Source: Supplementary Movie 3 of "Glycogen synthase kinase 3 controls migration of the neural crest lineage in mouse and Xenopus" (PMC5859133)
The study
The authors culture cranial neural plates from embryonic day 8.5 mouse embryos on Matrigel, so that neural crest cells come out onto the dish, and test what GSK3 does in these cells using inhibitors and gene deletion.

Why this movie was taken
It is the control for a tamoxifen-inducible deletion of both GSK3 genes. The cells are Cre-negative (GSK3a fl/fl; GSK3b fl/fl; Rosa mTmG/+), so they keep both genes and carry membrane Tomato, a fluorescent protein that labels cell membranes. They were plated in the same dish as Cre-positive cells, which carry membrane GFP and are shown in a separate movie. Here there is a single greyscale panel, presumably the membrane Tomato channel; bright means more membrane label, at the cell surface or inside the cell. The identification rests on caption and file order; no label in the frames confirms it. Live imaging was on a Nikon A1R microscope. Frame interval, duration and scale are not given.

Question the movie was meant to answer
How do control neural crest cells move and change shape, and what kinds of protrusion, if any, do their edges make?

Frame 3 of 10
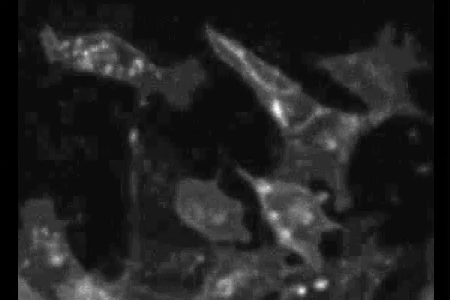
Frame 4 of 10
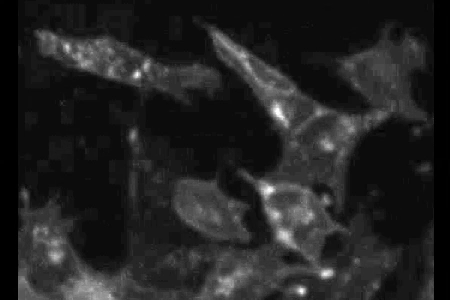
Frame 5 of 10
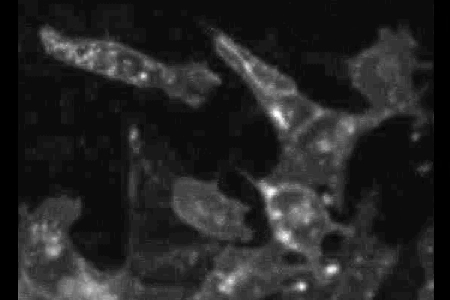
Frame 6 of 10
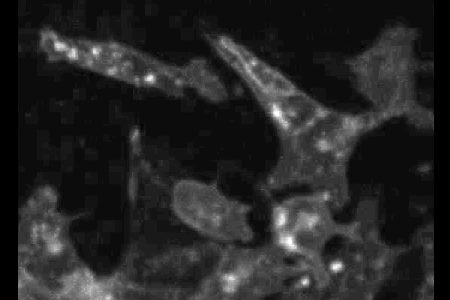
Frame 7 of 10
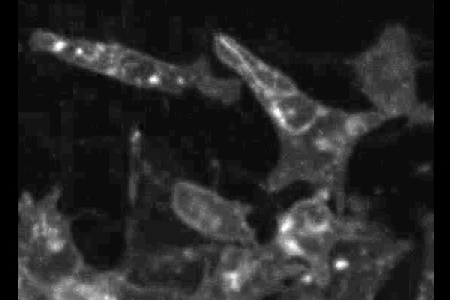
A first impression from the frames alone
A membrane-rich knob forms before the two cells separate and stays fixed after the lower cell lets go. Seen: a small bright knob is present at the corner of the lower central cell by frame 3. It caps that corner in frames 6 and 7 and stands apart from the cell edge in frames 8 to 10, almost unmoved, while the cell edge and internal membranes shift away. Known: migrating cells can leave migrasomes or adhesion remnants on retraction fibres. Inference: the lower cell may have left an anchored membrane package at its last contact. Because the knob predates separation, a structured junctional site is more likely than random tearing. The broad cell could instead own the knob.

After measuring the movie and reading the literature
A retracting cell seems to leave a knob
Once, in one mouse neural crest culture, a small bright swelling at the tip of a cell stayed in place beside its neighbour when the cell pulled back, much like the membrane bodies that migrating cells are already known to leave behind.

What could not be tested comes first: there is no z-stack, no label distinguishing the two cells and no adhesion or migrasome marker, and this is one event in one field. Cause and mechanism are untested.

When migrating cells pull back they often leave thin fibres and small membrane swellings. The first reader saw a bright knob between two control neural crest cells that stays behind when the lower cell lets go. It is there. The movie is stable to 0.7 px. The knob tops the upper right corner of the lower cell from frame 2-3 and settles near (325,195). It was not fixed throughout: up to about frame 4 it moved with the margin. From frame 6 to 10 it shifts by 2-3 px in all, while the cell edge beside it recedes by 5 to 19 px and a bright patch inside that cell moves about 20 px.

The brightest path joining knob to lower cell is 0.73 of the knob's peak in frame 3 and 0.32 in frame 10, and Movie 5, a re-encoding of the same field, agrees. The decline is not steady: the path dips at frame 5 and recovers at frame 7. Separation is clear only in frames 9-10, and a fibre below resolution may persist. The isolation measure flags 2 of 26 tracked spots, one of them a false positive inside another cell, so the case rests on the retreating edge.

In frame 3 dark gaps separate the knob from the broad cell while it is continuous with the lower cell. I infer that it began as a swollen tip of the lower cell. From frames 6-8 it abuts the broad cell, and final ownership is open: colour does not help, and co-movement was inconclusive. Debris remains possible. That the knob appears early does not argue for a structured junction, since any swollen tip would also predate detachment, and its gain-corrected brightness hardly changes.

The paper discusses protrusions and dynamic contacts but not this knob in what I checked. The other movies opened offer no fair repeat.

Chick cranial neural crest is known to leave retraction fibres and migrasomes that other cells take up (PMC9270958), and migrasomes start as fibre swellings (PMC9950420). This is best read as one possible mouse instance. What is left as new, deposition at a contact between cells, rests on a single event.

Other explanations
1. Owned by or passed to the broad cell at the end (about 22%). For: from f6-8 no gap is resolved upward to its process (path 0.35-0.43 of peak, near the brightness of the process itself). Against: separate in f3-4 (0.19-0.33 in the main movie). A co-movement test with that process was tried and is inconclusive (patch r 0.33-0.91).
2. Still part of the lower cell through a thin fibre or out-of-focus sheet (about 13%). For: f10 path 0.33 against an empty level of 0.09. It shades into the leading explanation.
3. Debris or a dead-cell fragment touched and released (about 12%). For: bright round bodies lie nearby, a static spot sits beside the explant in Movie 4, and frame 1 identity is unsure. Against: the spot moved with the margin in f2-3 and was continuous with it.
4. Drift, gain or compression artefact (about 3%). Drift 0.7 px or less; gain divided out; Movie 5 repeats the positions.

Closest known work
Nearest: PMC9270958 (opened in passages). Live chick cranial neural crest cells leave CD63-pHluorin deposits, retraction fibres and 0.3-2 micron migrasome-like bodies, and a time-lapse shows cells taking one up. Same: cultured cranial neural crest, membrane bodies left behind, neighbours involved. Differs: chick, with migrasome stains. Left as new: one mouse instance, unmarked, sited at a two-cell contact and visible before separation.
PMC9950420 (opened in passages): migrasomes begin as swellings of retraction fibres, later stabilised by tetraspanin 4. Not neural crest, not at a cell contact.
PMC5988567 (opened in passages): tension builds across the contact before colliding neural crest cells separate; the passages read describe no remnant.
PMC11473597 (abstract only): migrasome review, junctions or tips of retraction fibres.

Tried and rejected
Colour in Movie 5 to assign the knob: failed, both cells are red (G max 5-11 against field p99 of 75-122).
Growth as evidence of swelling: gain-corrected peak nearly flat.
Low movement as the special feature: rejected, other spots also move little.
Joined-to-isolated test on all long-lived spots: 2 of 26, one a false positive inside a cell.
Co-movement of the knob with the broad cell's process: inconclusive, process patches match poorly.
Drift and display scaling: rejected.
Searches for neural crest trogocytosis or remnants at separated contacts: no direct match.

